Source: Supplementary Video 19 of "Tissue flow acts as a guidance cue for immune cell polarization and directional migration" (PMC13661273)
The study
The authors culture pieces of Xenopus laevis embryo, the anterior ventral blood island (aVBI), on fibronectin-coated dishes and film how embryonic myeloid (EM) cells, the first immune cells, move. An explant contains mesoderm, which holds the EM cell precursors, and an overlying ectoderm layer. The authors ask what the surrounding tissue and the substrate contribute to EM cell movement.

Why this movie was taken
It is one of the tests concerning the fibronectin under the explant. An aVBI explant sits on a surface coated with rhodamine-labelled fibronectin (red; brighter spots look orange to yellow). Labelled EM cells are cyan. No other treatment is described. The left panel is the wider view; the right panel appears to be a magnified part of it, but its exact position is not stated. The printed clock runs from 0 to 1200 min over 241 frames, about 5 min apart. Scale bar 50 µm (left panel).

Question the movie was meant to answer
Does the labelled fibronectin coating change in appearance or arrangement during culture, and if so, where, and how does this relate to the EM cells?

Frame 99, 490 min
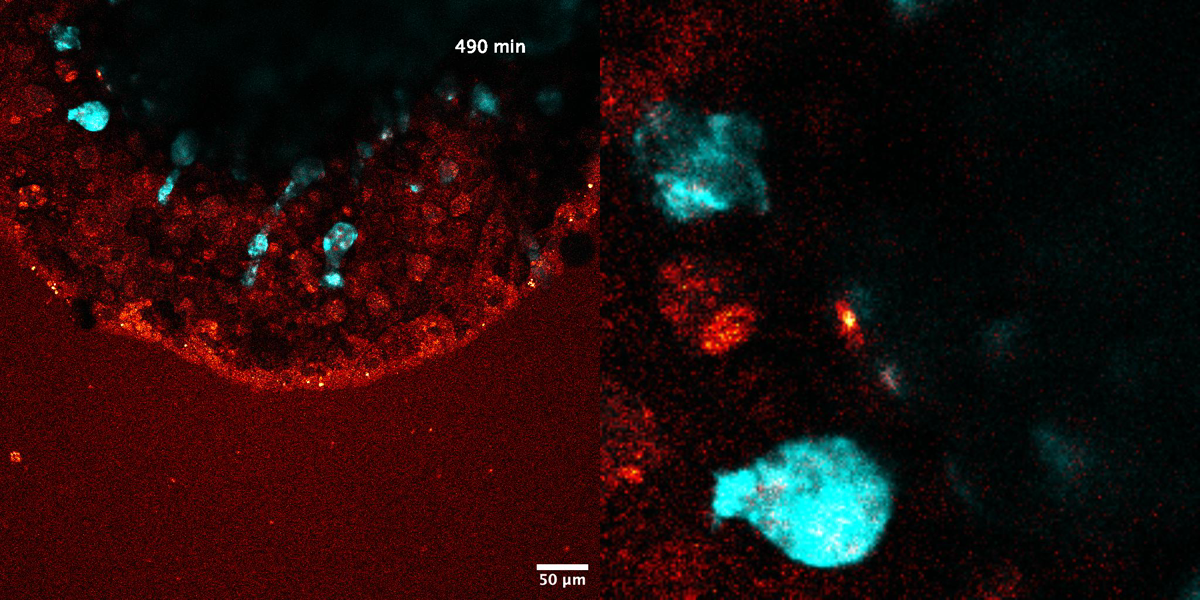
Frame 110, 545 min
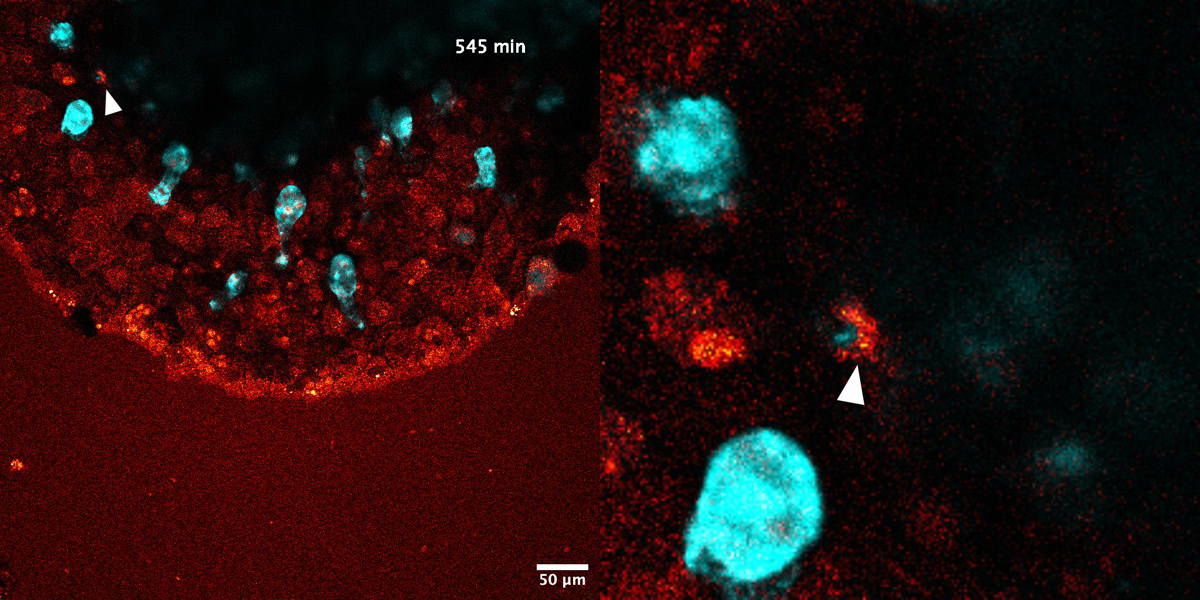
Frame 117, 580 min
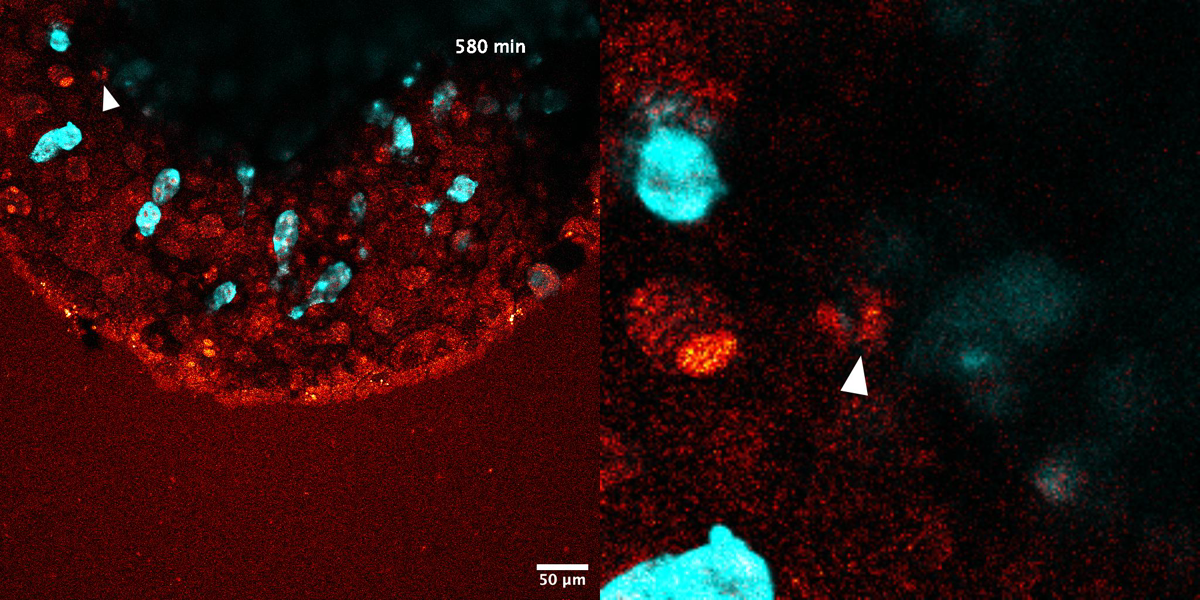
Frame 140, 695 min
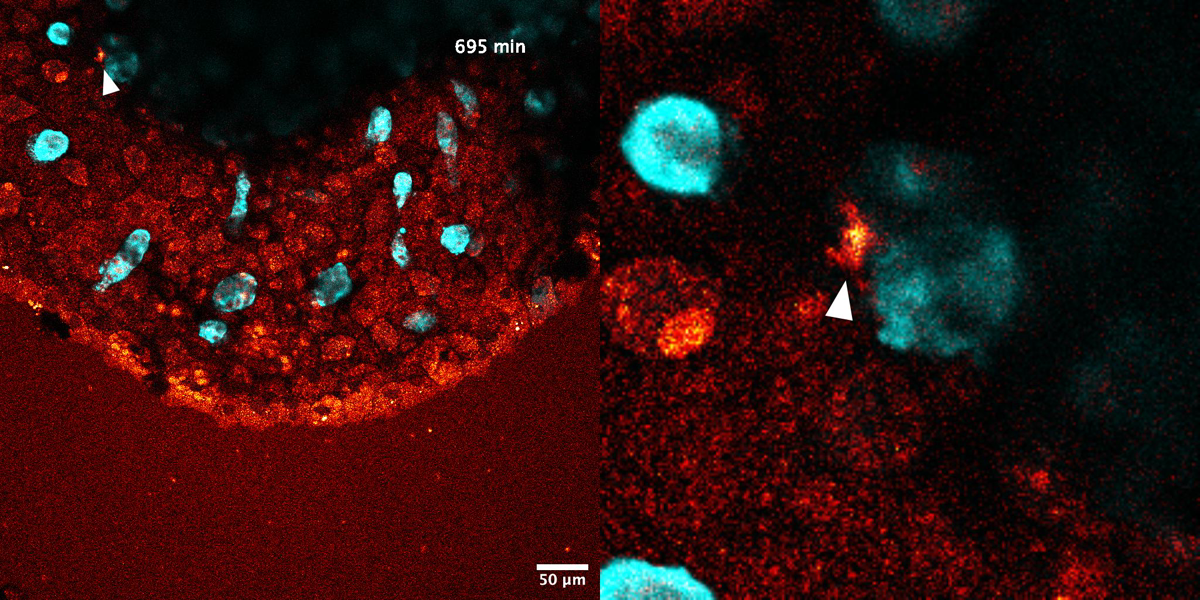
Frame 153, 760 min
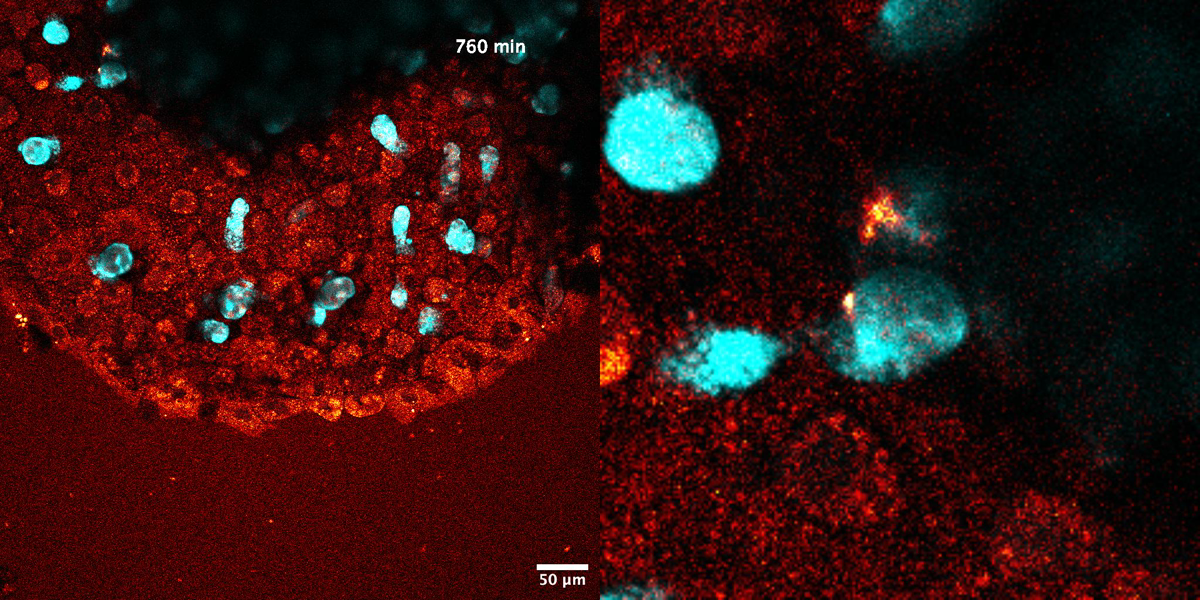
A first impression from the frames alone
One fibronectin deposit is repeatedly compacted, stretched and compacted again next to EM cells. Seen: the patch is bright at 480-510 min, a crescent around EM label at 545 min, two weak lobes at 580 min, an intense short-armed clump at 685-695 min, a strand plus spot at 750-760 min, a pointed strand at 785 min, thin and faint at 820-830 min, and a compact bright spot at 885-890 min. Recovery after each dim phase argues against simple digestion. Inference: the deposit behaves like an elastic tethered material that cells load and release, which fits integrin-actomyosin traction on matrix rather than one-way clearance. The authors' arrow shows that they noticed the patch; the reversible cycling is the part worth a closer look. Changes in depth could mimic some of these phases.

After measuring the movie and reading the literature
Immune cell appears to tug one fibronectin clump
One rare fibronectin clump in one frog-embryo explant repeatedly changes shape and brightness beside early immune cells, and once a thin strand lies between it and a passing cell, but part of the apparent loosening and re-tightening probably comes from the clump moving through the imaged plane, and who pulls it was not tested.

Not tested: force, recoil, depth, or any block of cell contractility. Everything below concerns 1 deposit in 1 explant.

Fibronectin coats the dish, and these explants only rarely gather it into visible fibres. Here one bright clump sits at the inner edge of the red tissue, next to the dark mesoderm from which EM cells emerge. The first reader saw it tighten, stretch and tighten again, and proposed an elastic material loaded and released by cells.

The sequence is there: compact at 500-530 min, a crescent at 545, two weak lobes at 570-605, a branched mass at 650-700, drawn out at 725-745, bright at 755-795, faint with a separate tip at 810-830, and a spot at 865-905. A red body nearby kept its brightness at 570-605 min while the clump's peak fell to 0.60 of flanking values, so that dip was not a whole-image effect.

What it means is less clear. A clump that only tightens in the plane should keep its total signal. In 2 of 3 recoveries the signal rises 1.7-1.8x, so material probably left and re-entered the plane. In the third (810-830 to 865-905 min) it stays nearly level, 316 to 289, while the radius falls from 6.9 to 3.9 µm, which does look like compaction. Repeated load and release is therefore unproven, and one real tightening is plausible. Nothing is stated about z-stacks for these time-lapses.

At 540-545 min a spot of EM label occupies a hollow in the fibronectin. At 735-755 min one strand lies between the clump and the flank of a large EM cell; at 760 min it is gone, red material is on the cell edge and the clump is compact. Automatic tracking did not confirm contact, with gaps of 1.6-4.4 µm at 740-750 min after the strand broke into pieces, and a later strand ends 2-8 µm from the large cell. EM label nearby does not significantly predict the clump's size or brightness. Unlabelled cells may do the pulling.

The endogenous fibronectin movie shows one loose-compact-open sequence, judged by eye. The paper arrows the rhodamine deposit, finds fibres in 4 of 21 explants and says they have little to no interaction with EM cells, while reporting EM contact with endogenous fibres. The single contact here slightly qualifies that sentence and leaves the authors' conclusion about ectoderm intact. Cells pulling extensible fibronectin is established. This is a small new case of known behaviour.

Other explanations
1. Depth only, a fixed shape moving or tilting through the plane (about 15% as the whole story). For: non-conserved signal in 2 of 3 recoveries; deposit next to out-of-plane tissue. Against: topology changes over consecutive frames; signal kept in the third recovery.
2. Elastic tether repeatedly loaded and released by EM traction, the first reader's view (about 15%). For: 1 strand to an EM flank, clump compact and bright once it is gone, third recovery at constant signal; radius and peak anticorrelate (-0.69). Against: 2 of 3 recoveries gain signal; no overall link to EM label; no recoil or strain test.
3. Traction by unlabelled mesoderm or ectoderm cells instead of EM cells. Included in the best explanation and not separable from EM traction here. For: such cells surround the deposit. Against as sole cause: the clearest strand lies on a labelled EM cell.
4. Digestion and new deposition (about 3%). Against: loss and return at the same object within tens of minutes.
5. Global laser, bleaching or display change (about 2%). Against: control body flat at 570-605 min; correlation with global red 0.15 or less.
6. Debris, endocytosed label or bleed-through (about 5%). Median red inside bright EM cells is 46-72 of 255, but the top 1% reaches 135-254, so the red patch on the EM cell at 760 min could partly be ordinary internal red signal.

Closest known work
Nearest outside paper opened: PMC3741624. Mesenchymal stem cells harvest plasma fibronectin, assemble fibrils and pull on them, with strain read by FRET. Same: cells pulling newly gathered plasma fibronectin. Different: cell type, no embryo tissue, strain measured. Left as new: at most one example beside an embryonic myeloid cell.
PMC13661273 (source, opened): same deposit arrowed and called a fibre; contact of EM cells with endogenous fibres reported; no dynamics measured.
PMC12055646 (opened): cell-derived fibronectin fibrils are viscoelastic under repeated load; cites Ohashi 1999 for stretch to four times resting length. No immune cells or embryo.
PMC3365023 (opened in passages): fibronectin network texture changes in avian embryos, tissue scale.
PMC7108867 (abstract only): fibronectin remodels mechanically in zebrafish spinal column development.
Ohashi 1999, PMC26752: could not be opened.

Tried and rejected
Global brightness change at 570-605 min (control flat). Mass-conserving compaction as an account of all three recoveries: fails in 2 of 3, holds in the third. The simulation was only a rough bound: it clips when narrow and its signal correlated with radius (0.75). Thresholded area against mean intensity (0.18 to 0.56) is biased upward and is not used as evidence. EM label near the deposit against its size or brightness: not significant. Automatic protrusion search after 545 min was contaminated by arrow edges and white LUT pixels; only 540-545 min is used. Automatic strand-tip tracking failed once the strand broke up: it gives tip-to-cell gaps of 1.6-4.4 µm at 740-750 min where the frames show contact, so the strand events rest on the frames. Border tracking was noisy.

